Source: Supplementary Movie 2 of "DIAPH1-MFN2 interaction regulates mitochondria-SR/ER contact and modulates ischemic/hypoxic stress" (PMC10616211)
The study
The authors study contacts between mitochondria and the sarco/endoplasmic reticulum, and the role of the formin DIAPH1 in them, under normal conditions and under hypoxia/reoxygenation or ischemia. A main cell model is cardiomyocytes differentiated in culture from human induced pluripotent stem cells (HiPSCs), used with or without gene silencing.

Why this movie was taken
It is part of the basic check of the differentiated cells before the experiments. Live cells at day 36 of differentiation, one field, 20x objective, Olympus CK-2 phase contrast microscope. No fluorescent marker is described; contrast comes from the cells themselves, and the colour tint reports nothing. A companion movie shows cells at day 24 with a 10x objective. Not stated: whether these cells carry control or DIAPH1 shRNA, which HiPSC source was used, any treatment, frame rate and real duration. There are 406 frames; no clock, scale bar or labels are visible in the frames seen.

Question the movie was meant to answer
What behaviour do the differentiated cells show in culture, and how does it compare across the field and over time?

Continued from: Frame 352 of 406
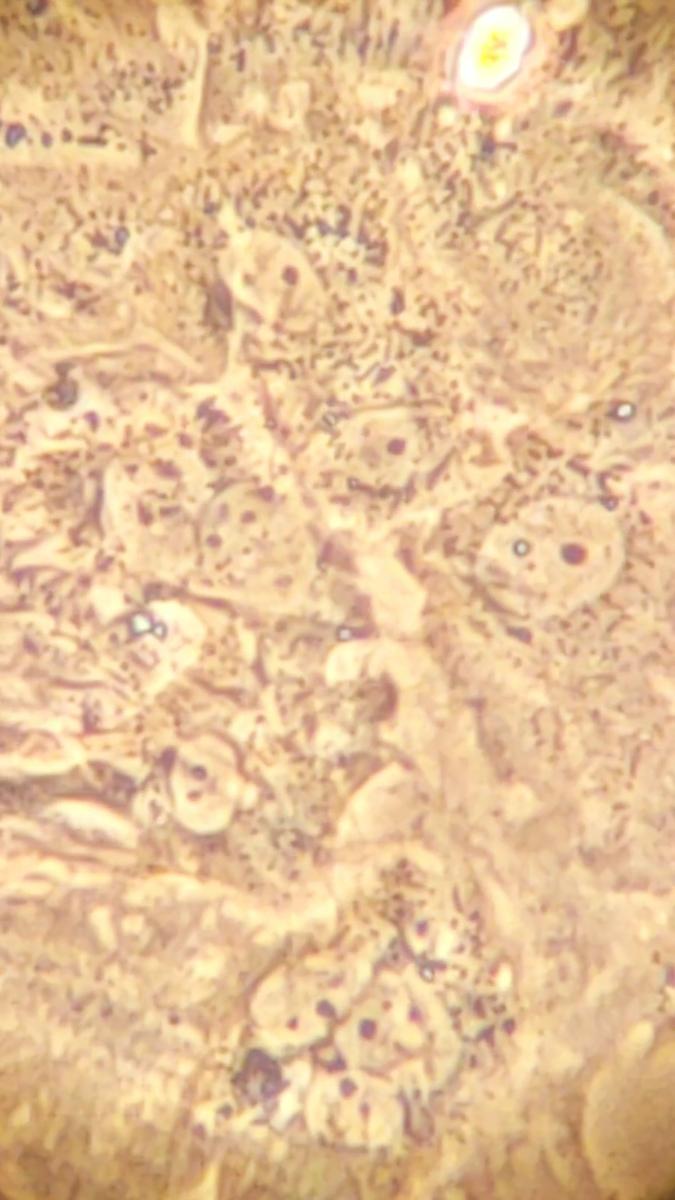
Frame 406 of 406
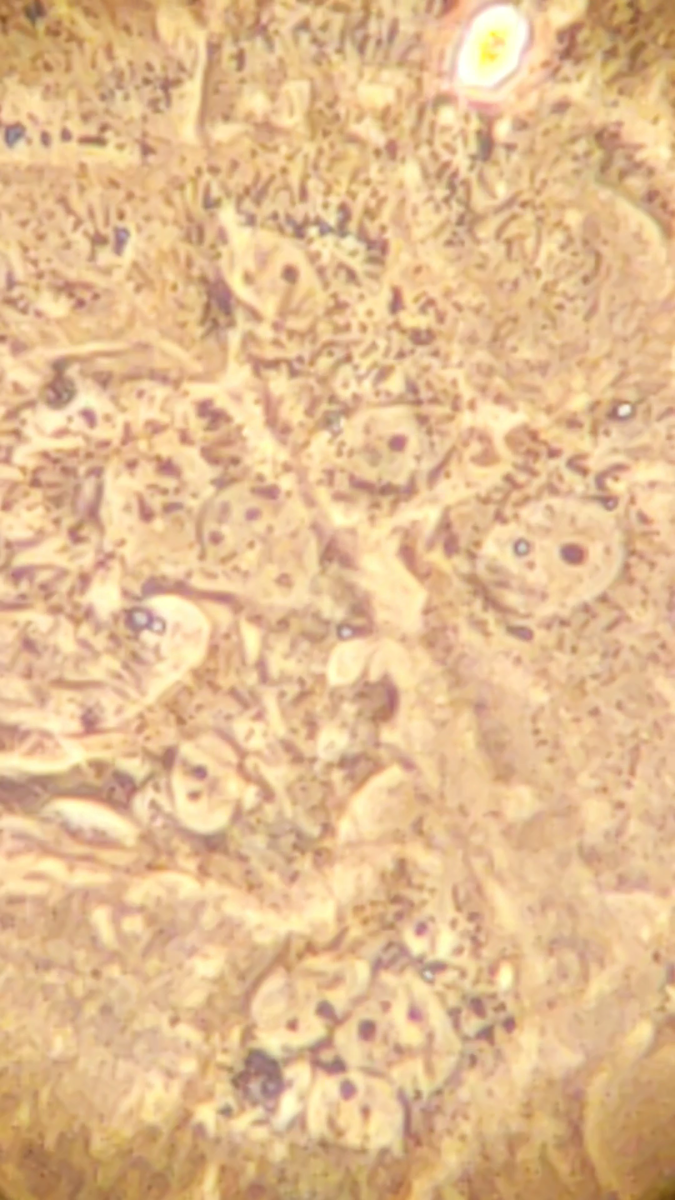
The cells complete three more contractions, peaking near frames 358, 374 and 390, and the movie ends at the height of the next, at frames 405 to 406. The pale cell is smoothly curved at frame 390 and loses that curve by 394, when the patch is only halfway back; the patch is slack at about 398, moving out again by 400, and the pale cell is curved from 404. Full rest is therefore brief.

The difference from frame 352 is beat phase, not remodelling. Counting from the start, 26 contractions follow one another 16.0 frames apart with almost no jitter and no loss of displacement, so the cells keep restoring calcium and supplying ATP well enough to contract, though neither is measured. The three-nucleus cluster and other parts of the sheet share the rhythm with smaller shifts. That shared timing does not separate electrical coupling from mechanical pull, locate the pacemaker, or show any role for DIAPH1 contacts.

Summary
These day-36 cells form a crowded, attached sheet that beats rhythmically, with no stimulation mentioned in the background. In hiPSC-derived cardiomyocytes generally, calcium entry through L-type channels and release from the sarcoplasmic reticulum drive each transient, and SERCA refills the store (PMC3069979). Only the mechanical output is visible here. Contraction is already under way at frame 1 and peaks at frames 6 to 7; 26 contractions follow one another to the last frame, 16.0 frames apart with a spread of about 0.2 frames. In each, the patch around the multi-nucleolated nucleus shifts by about 3-4% of that nucleus's width, and the pale cell with two refractile granules swells into a smooth curve, then returns to an angular shape. The outward stroke takes about seven frames and the return about nine, with about five frames spent near rest. Slack positions and displacement do not drift, so relaxation is mechanically complete and no remodelling is evident. Calcium, voltage and ATP were not measured.

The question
The movie shows clearly that the cells beat spontaneously and keep a very regular pace throughout. Across the field the beat is widespread but uneven. Nearly every region carries a trace of the same 16-frame rhythm, and neighbouring regions move in different directions, so whole-field shake does not explain it. Displacement is largest around the multi-nucleolated nucleus and pale cell, about 40% as large in the three-nucleus cluster, intermediate at the side and upper corners, and close to nil at the large nucleus across the field. Most moving regions keep within about a frame of the main patch, while parts of the three-nucleus cluster trail by one to three frames. The day-24 companion also beats rhythmically, but with frame rates unstated and another objective its pace cannot be compared. Rate in beats per minute, which cells are myocytes, how the rhythm is shared and any DIAPH1 effect remain unanswered.

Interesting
1. The pale cell expands with each beat, locally by roughly 15%, while the tissue on either side moves apart. This favours a soft cell stretched by contracting neighbours over a myocyte shortening by itself. I am confident of the expansion, moderately of the cause, because its brightness changes too. Calcium imaging with traction-force mapping, then troponin T and α-actinin staining of the same field, would test it.

2. The three-nucleus cluster shares the rhythm but trails the main patch. Later electrical activation, a slower contraction or sluggish passive transmission could each explain this. Confidence is high for the delay, low for the cause. In other hiPSC-cardiomyocyte sheets, contraction can start at several sites although excitation spreads one way (PMC7511828), so motion timing alone does not map conduction. Voltage imaging, with gap-junction block or blebbistatin, would separate them.

3. Several nuclei are large, some have multiple nucleoli, and three lie together, with granules and short rods crowding the cytoplasm around many nuclei. This could mean polyploid or multinucleated cells with clustered, immature mitochondrial organisation. Confidence is moderate for the appearance, low for the interpretation. Membrane, DNA-content and mitochondrial staining, with a troponin marker, would test it.

